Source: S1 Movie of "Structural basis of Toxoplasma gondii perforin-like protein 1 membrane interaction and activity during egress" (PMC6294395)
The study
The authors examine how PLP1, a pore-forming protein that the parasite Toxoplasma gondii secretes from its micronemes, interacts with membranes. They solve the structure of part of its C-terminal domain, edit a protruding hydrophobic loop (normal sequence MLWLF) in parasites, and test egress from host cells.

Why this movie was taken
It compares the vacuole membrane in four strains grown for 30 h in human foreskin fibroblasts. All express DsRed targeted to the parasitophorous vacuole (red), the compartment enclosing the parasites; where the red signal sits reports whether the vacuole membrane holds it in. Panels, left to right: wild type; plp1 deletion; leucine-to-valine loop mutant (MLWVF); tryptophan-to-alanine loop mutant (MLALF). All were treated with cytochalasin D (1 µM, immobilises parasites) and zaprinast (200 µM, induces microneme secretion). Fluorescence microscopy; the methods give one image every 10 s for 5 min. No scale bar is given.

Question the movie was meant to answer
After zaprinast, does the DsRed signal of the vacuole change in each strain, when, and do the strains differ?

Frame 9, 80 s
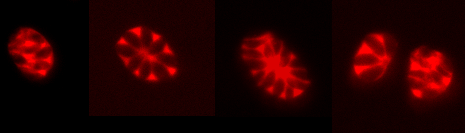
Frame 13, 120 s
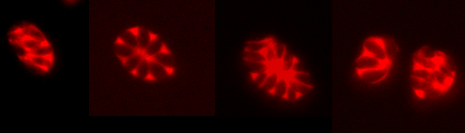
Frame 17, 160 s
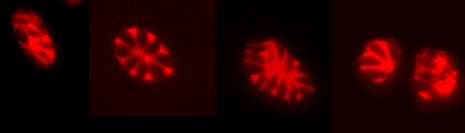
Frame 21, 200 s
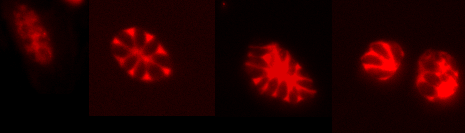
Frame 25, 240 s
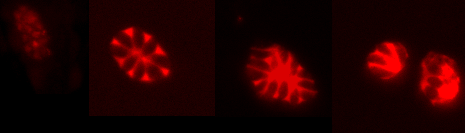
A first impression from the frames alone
DsRed moves from the outer wedges to the convergence point while the closed vacuole becomes compact and parasite profiles look shorter. Seen: at 0 s the brightest DsRed lies in large wedges between the parasites' outer ends and the convergence point is dim. From about 100-110 s the wedges thin to spokes and the convergence point fills, until one large pool dominates by 240-300 s. The dark parasite profiles become much shorter and the vacuole smaller, with no haze outside. The neighbouring vacuole gains a large pool on one side from about 130 s. Established: in a rosette the posterior ends usually converge on a residual body, and an actin-dependent network links the parasites to it. Inference: posterior ends may be detaching from the residual body and parasites moving outward, through loss of that network (cytochalasin D, calcium, or both). This would be a pre-egress step upstream of PLP1 pores. A tilt of the vacuole, host squeezing or saturation of the pool could imitate it.

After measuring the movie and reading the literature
Fluid shifts inside a still-closed parasite vacuole
In one closed Toxoplasma vacuole of a mutant that cannot open it, the red fluid left the gaps between the parasites' outer ends and gathered where the parasites converge, and in its neighbour the fluid moved to one side, without any visible leak.

What cannot be tested comes first: the movie has no uninduced or single-drug control, no z-stack and no marker of host, residual body or actin. Cause and mechanism stay open, and tilt cannot be excluded.

The observation itself holds. Fluid redistributes in 2 of 2 MLALF vacuoles; movement from the outer wedges to the convergence point is clear in 1 of 5 vacuoles in the movie. In that one, bright outer pixels fall from 230 to 99 by 140 s, mostly after 70 s, and inner ones rise from 6 to 325, with opposite changes in mean grey and a steady total without haze. Jittering the hand-placed axis leaves this unchanged. In the neighbour, the upper-left quadrant empties (174 to 22 bright pixels by 240 s) as the lower-right fills (156 to 319): one-sided, with no convergence point identified.

Two phases are worth separating. From 70 to 140 s the wedges empty while the middle parasite's profile stays at 25 to 22.5 px and equally dark. After 200 s the profile shortens to 15.5 px, but brightens from about 109 to 150, while projected area falls 20% with intensity kept. I infer that late shortening is mostly tilt or overlying fluid, not contraction.

For the early phase I favour reshaping of the vacuole that packs the outer ends together: it narrows across the parasites, and outer tip to far pool edge stays 34-36 px. Against this, most narrowing comes after the wedge loss, hull solidity shows no notch, and host retraction is only suggested by shared drift.

Other strains do not give a clean repeat. MLWVF loses one wedge (146 to 31, but 62 at 200 s), while its shell and core both brighten; wild type deforms and its shell brightens; the single deletion vacuole brightens centrally but keeps eight wedges. One vacuole per strain cannot assign the change to PLP1.

Detachment from the residual body is plausible, not shown. The nearest paper opened, PMC5375643, reports actin-network collapse 10-60 s after ionophore, with the residual body intact. S5 Fig supports outward apical ends in fixed MLALF parasites. Plasmodium vacuoles round up before rupture.

The source paper plots only one intensity per vacuole and describes retention or loss. Ten searches found no account of lumenal fluid moving before permeabilisation in Toxoplasma; that is what is left as new, in two vacuoles. Unsaturated 3D imaging, with each drug alone and both, would decide it.

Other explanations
1) Release of posterior ends from the residual body by loss of the parasite actin network through calcium and/or cytochalasin D (about 25%). For: ionophore collapses the network in 10-60 s, before motility; cytochalasin D collapses it too; S5 Fig shows fixed MLALF parasites with micronemes, hence apical ends, outward, so the pool probably lies at posterior ends. Against: that network paper says the residual body stays intact; the one plp1-deletion vacuole had both drugs and keeps its wedges (whether its parasites responded is unknown); no marker here. 2) Tilt or refocus explains everything (about 20%). For: drift, rounding, conserved intensity, early sharpening, an out-of-focus parasite at right. Against: from 70 to 140 s the outer bright count halves (209 to 99) while the profile stays 25 to 22.5 px and its brightness is unchanged. Only z-stacks can exclude it. 3) True parasite shortening (about 5%): not separable from projection. 4) Saturation alone (<5%): outer and inner means move oppositely. 5) Leakage through weak pores (<5%): total flat, no haze.

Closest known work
Nearest, opened (passages): PMC5375643. Calcium ionophore collapses the inter-parasite F-actin network in 10-60 s, before motility, and cytochalasin D collapses it. Same: early change inside the vacuole before egress. Differs: actin, not lumenal fluid or vacuole shape; residual body intact. Also opened (passages): PMC11731718, Plasmodium vacuole rounds without swelling, calcium-dependent and triggered by inducers, before rupture; differs in genus and host cell, no lumen map, and poration is said to precede rounding. PMC6372287, BIPPO sends F-actin to the basal pole shortly before egress. PMC8986705, Neospora rosettes break down after ionophore, with motile parasites. PMC9113570, same inducer plus cytochalasin D, vacuole pH. PMC4223073, PLP1-dependent permeabilisation of immobilised parasites. Search opening only: PMC6147133, premature scission from residual bodies disorders vacuoles. Not available: PMC2662845. Left as new: position of lumenal fluid over time in an induced but unopened vacuole, in two vacuoles.

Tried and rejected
Saturation alone, leakage, repeated frames and axis placement were tested and do not produce the shift. Early focus sharpening is real. Went against my reading: (a) shell/core counts show no outer loss in either MLALF vacuole; (b) in wild type the shell count doubles, 126 to 251 by 140 s, with core flat, so no inward shift by that measure, although its inner/outer ratio rises 1.44 to 1.92 by 180 s; (c) MLWVF gains in shell as well as core (138 to 268, 573 to 887), its inner/outer ratio rises mainly early with focus (1.71 to 1.87), and its one measured wedge falls 146 to 31 but reads 62 at 200 s; (d) the deletion centre rises 141 to 166 by 120 s, with the eight wedges kept (237 to 253); its ratio rises 0.90 to 1.15; (e) no shape change is shared across strains. I therefore dropped the claim that all strains carrying PLP1 share the event.

